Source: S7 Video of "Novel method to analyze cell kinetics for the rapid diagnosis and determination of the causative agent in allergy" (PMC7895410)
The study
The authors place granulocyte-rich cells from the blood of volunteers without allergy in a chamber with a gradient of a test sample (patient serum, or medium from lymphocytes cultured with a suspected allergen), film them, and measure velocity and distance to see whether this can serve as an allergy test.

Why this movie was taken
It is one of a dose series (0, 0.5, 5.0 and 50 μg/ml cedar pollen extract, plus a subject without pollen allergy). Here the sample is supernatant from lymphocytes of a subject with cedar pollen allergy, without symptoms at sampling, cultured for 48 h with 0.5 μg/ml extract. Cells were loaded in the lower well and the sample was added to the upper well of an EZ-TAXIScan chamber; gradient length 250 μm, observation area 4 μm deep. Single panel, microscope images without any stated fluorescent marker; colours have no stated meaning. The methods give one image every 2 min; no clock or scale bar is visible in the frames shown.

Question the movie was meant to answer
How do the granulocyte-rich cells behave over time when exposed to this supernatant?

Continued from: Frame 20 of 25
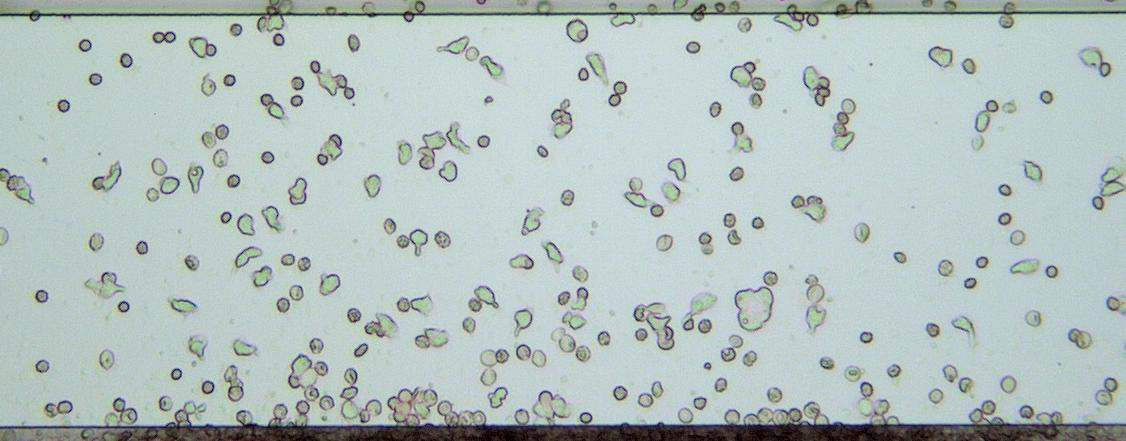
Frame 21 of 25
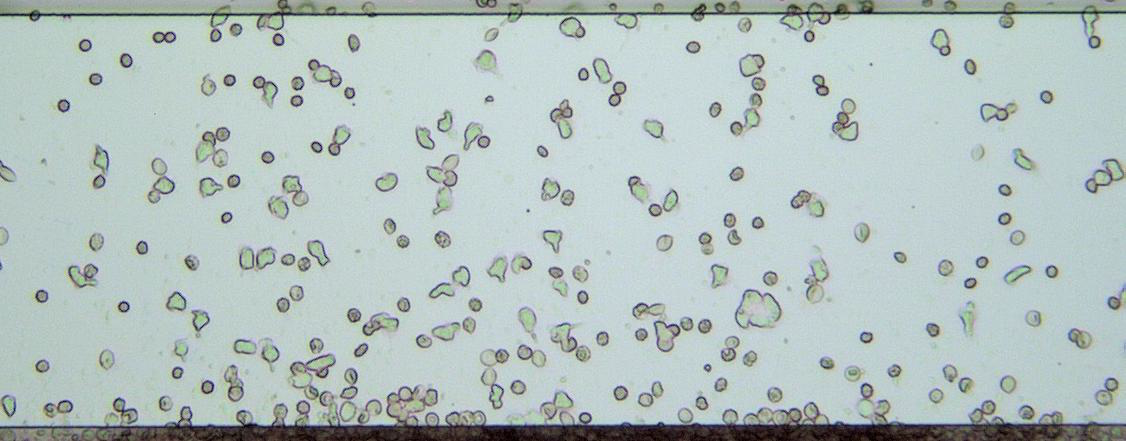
The granulocytes are still migrating toward the sample well, but one long hold has not broken. The granulocyte long pressed against two dark cells gains only about 2 µm and still overlaps them, with one dark cell now drawn out beneath it, so adhesion probably holds it while it pulls. The cell lodged between two rounded cells has apparently freed itself and climbed about 24 µm, still trailing a stalk, while both rounded cells stayed put.

Contacts also move passive cells. Near the sample side at far right, a granulocyte climbs about 20 µm and a dark cell follows by about 16 µm, probably towed. In the upper mid-terrace, a rounded pair shifts about 15 µm, mostly sideways, among crawlers, while isolated cells nearby remain fixed; local pushing fits better than flow.

The broad sheet stays in place and looks more lobed. A crawler beside it climbs roughly 18 µm past it rather than joining, which further weakens swarming.

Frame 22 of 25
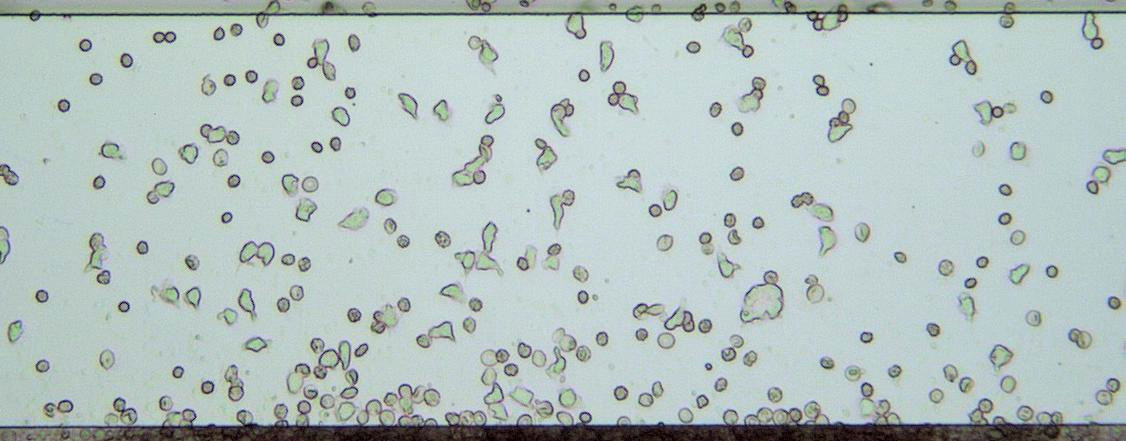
The granulocytes continue to migrate toward the sample well, and some pull hard enough to deform the cells they touch. On the upper left, a granulocyte climbs about 12 µm from between two rounded cells. One stays put, while the other follows by about 6 µm, stretched into a spindle behind the crawler's narrowed rear. Such deformability fits a red cell tethered by adhesion, supporting passive red cells among the rounded population. Just below, another granulocyte frees itself from a dark cell and gains about 11 µm, so adhesion strength probably varies between contacts.

Headings remain uneven. One flattened mid-terrace crawler apparently travels about 30 µm diagonally, drawn into a teardrop, whereas a nearby granulocyte seems to slip about 9 µm back toward the loading well. The rounded pair in the upper mid-terrace shifts roughly 20 µm sideways with granulocytes still attached, while isolated cells hold position.

The broad sheet is smoother again and has barely moved. A smooth margin alone does not make it one cell: it still covers about four times the area of a single crawler, so adherent granulocytes remain likelier. Its neighbours show no convergence.

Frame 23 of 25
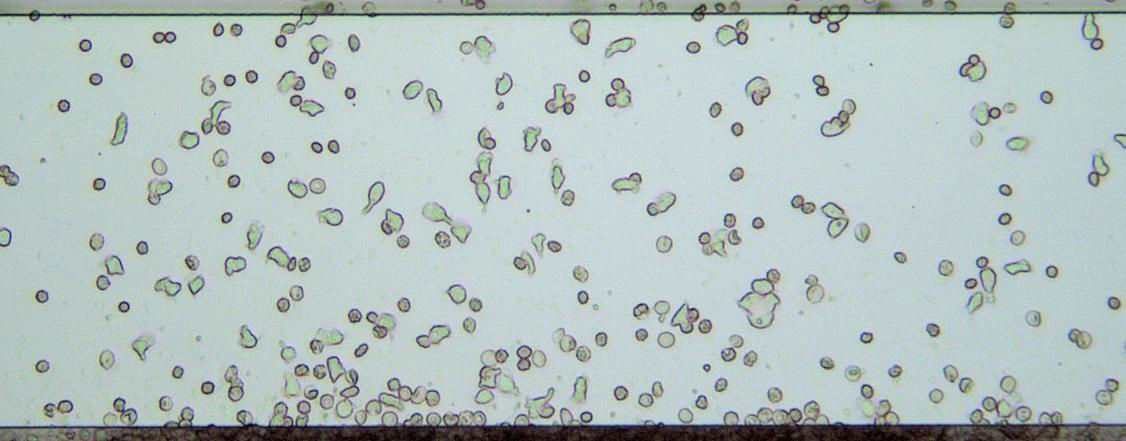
The granulocytes keep migrating toward the sample well, repeatedly freeing their rears from passive cells. In mid-terrace, a tailed granulocyte leaves its rounded neighbour in place and climbs about 19 µm (roughly 9 µm/min), its long stalk now shortened, as expected when myosin contraction pulls in a released rear. Another climbs about 15 µm past a small dark cell that barely shifts. On the upper left, the stretched passive cell has apparently lost its tether and become rounder, supporting the earlier suggestion of a deformable red cell.

Below, the group of three granulocytes has broken up. Two have probably moved diagonally by 24–35 µm, with the leader's thin tail reaching the follower; this could be adhesion or simple overlap. The chain of granulocytes above rearranges around rounded cells that stay put.

The broad sheet now shows a separate oval outline at its upper edge, shifting the balance back toward several adherent or overlapping cells, though a crawler beside one spread cell remains possible.

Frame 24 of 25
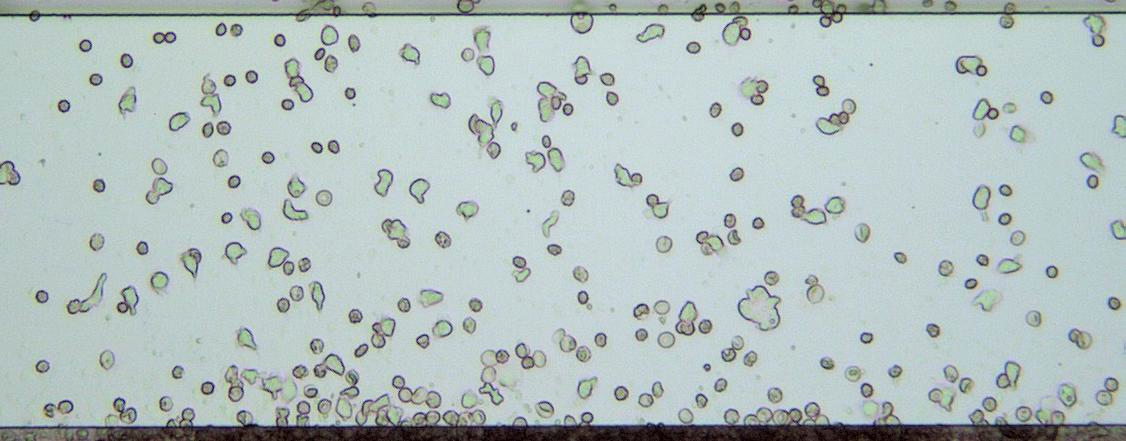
The granulocytes still migrate mainly toward the sample well, but direction and adhesion vary. The two mid-terrace cells joined by a tail have separated, each climbing about 13–14 µm, so their link was overlap or weak adhesion. Higher up, one member of a neighbouring pair gains about 21 µm while the other barely moves.

A granulocyte has also freed itself from two dark cells: one stays, while the other shifts about 7 µm and becomes pointed, probably pulled before its tether broke. On the far left, a long granulocyte now reaches back toward the loading well, touching a rounded cell apparently displaced about 22 µm that way. Nearby isolated cells stay fixed, so a temporary repolarisation with pushing or towing fits better than flow.

The broad sheet is again one lobed outline, about 25 by 27 µm, without the separate oval. At about four times the area of a single crawler it fits tightly adherent granulocytes better than a single spread cell, though neither is proved; there is still no convergence suggesting swarming.

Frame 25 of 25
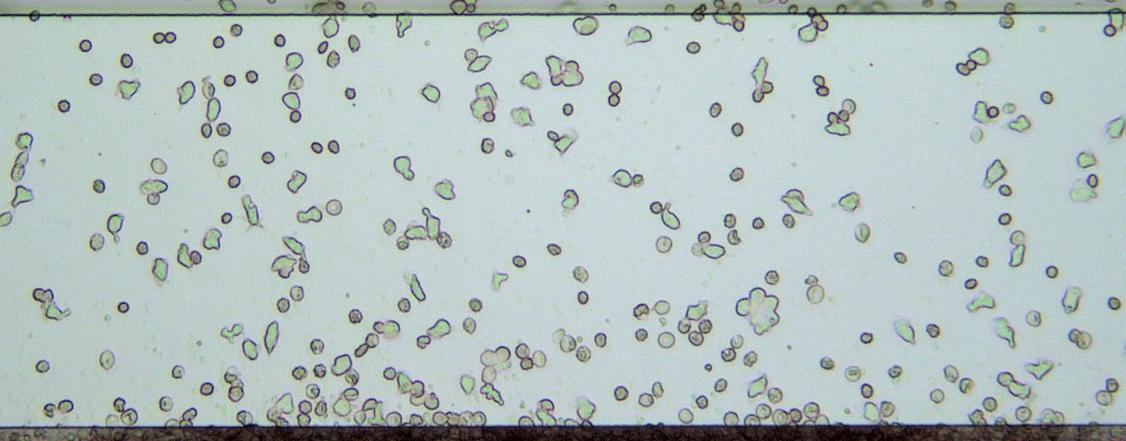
The granulocytes are still climbing about 48 min after the first image, so the response has not ended, but it is losing pace. Among crawlers followed from image to image, the typical gain toward the sample well was about 3 µm/min between 18 and 36 min and is 1–2 µm/min over the last 6 min, and the share advancing has dropped from about 70% to about 55%. A flattening gradient, desensitised receptors or crowding could each explain this. On the right, one cell leaving the crowd near the loading edge has apparently gained 25 µm (12 µm/min), so recruitment continues.

Contacts again have mixed outcomes. In the upper mid-terrace, two granulocytes and a dark cell shift together about 14 µm, while an isolated dark cell beside them stays fixed, so adhesion probably carries the passive cell. Lower down, a granulocyte slips sideways from between two rounded cells that stay put. On the far left, the backward-reaching granulocyte now lies farther sideways, its rounded partner apparently displaced with it, so its return toward the loading well was not sustained.

The broad sheet is now a petal-like rosette, which favours several adherent cells without excluding one lobed cell.

Overall, crawling amid untouched passive cells that stay put supports sustained, directed migration. Whether allergen-induced lymphocyte factors drive it requires the dose series and non-allergic comparison.

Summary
Blood granulocytes, probably mainly neutrophils, sense chemoattractants through G-protein-coupled receptors. In other work, actin then pushes the front forward while myosin retracts the rear. At 0 min most cells are rounded. By 2 min several polarised cells have left the loading edge, and by 12 min one leader has probably crossed the whole terrace and a second is at the sample-side edge. Recruitment widens by 18 min into a wave along almost the whole loading edge. Between 22 and 30 min crawlers occupy the full terrace, and from about 28 min more cross the far edge. Migration continues at 48 min, but more slowly. Leaders advance at up to 28 µm/min and conspicuous crawlers at about 10–20, assuming 2-min images and a 250 µm terrace. The typical followed cell, including stalled ones, nets only about 3 µm/min toward the sample at 18–36 min and 1–2 µm/min at the end. Cells pause, turn sideways or occasionally reverse. Rounded cells, probably mostly red cells, hold position where no crawler touches them, so bulk flow does not explain the advance.

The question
Exposed to this supernatant, the first granulocytes polarise within about 2 min, and cells migrate mainly toward the sample well for at least 48 min, with a slackening pace. Frames 1, 2, 4 and 7 show the onset, 10–16 the broad wave, and 21–25 its slower persistence. The movie answers how the cells behave clearly in qualitative terms, but only partly in quantity, because contacts make some tracks uncertain. It does not show that the response is specific to cedar allergen. In the companion movie without extract, granulocytes also crawl toward the sample; the leaders are later, and about 25 detected crawlers lie past halfway at 48 min against about 45 here. About 140–150 lie there with 5.0 and 50 μg/ml, whereas cells facing the non-allergic subject's supernatant (50 μg/ml) mostly stay near the loading edge. Serum, medium or constitutive lymphocyte factors may therefore supply part of the attraction seen here. Each dose is a single run with its own cell load, and the gradient is not visualised.

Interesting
1. Granulocytes displace passive cells by contact. In the half nearer the sample well, about three-quarters of the rounded cells that crawlers touched had left their places by 48 min, against 2 of 11 untouched ones. One was towed about 50 µm in 10 min (frames 11–16), and another stretched into a spindle before its tether broke (frames 22, 23). Their rears may adhere to probable red cells strongly enough to slow migration. Confidence is good for displacement by contact, moderate for adhesion, since pushing could look similar. Faster imaging, glycophorin A and CD66b labels, red-cell depletion and integrin blockade would test this.

2. A broad body in the lower mid-terrace stays put while crawlers pass, ending as a rosette (frames 17–25). It forms where a chain of separate cells lay and covers about four times the area of one crawler, so it is probably an adherent granulocyte group, though one spread cell, perhaps a monocyte, is not excluded. No sustained convergence supports swarming. Nuclear, CD14 and CD66b labels, then an LTB4-receptor blocker if it is a group, would help.

3. Migration slows late, and earlier some leaders stall or turn near the sample well while neighbours climb, one later resuming (frames 12–14). A flattening gradient, receptor desensitisation or crowding could explain this. Confidence is moderate for the slowing, low for its cause. Tracking many cells at several concentrations, with a tracer for the gradient, would test it.

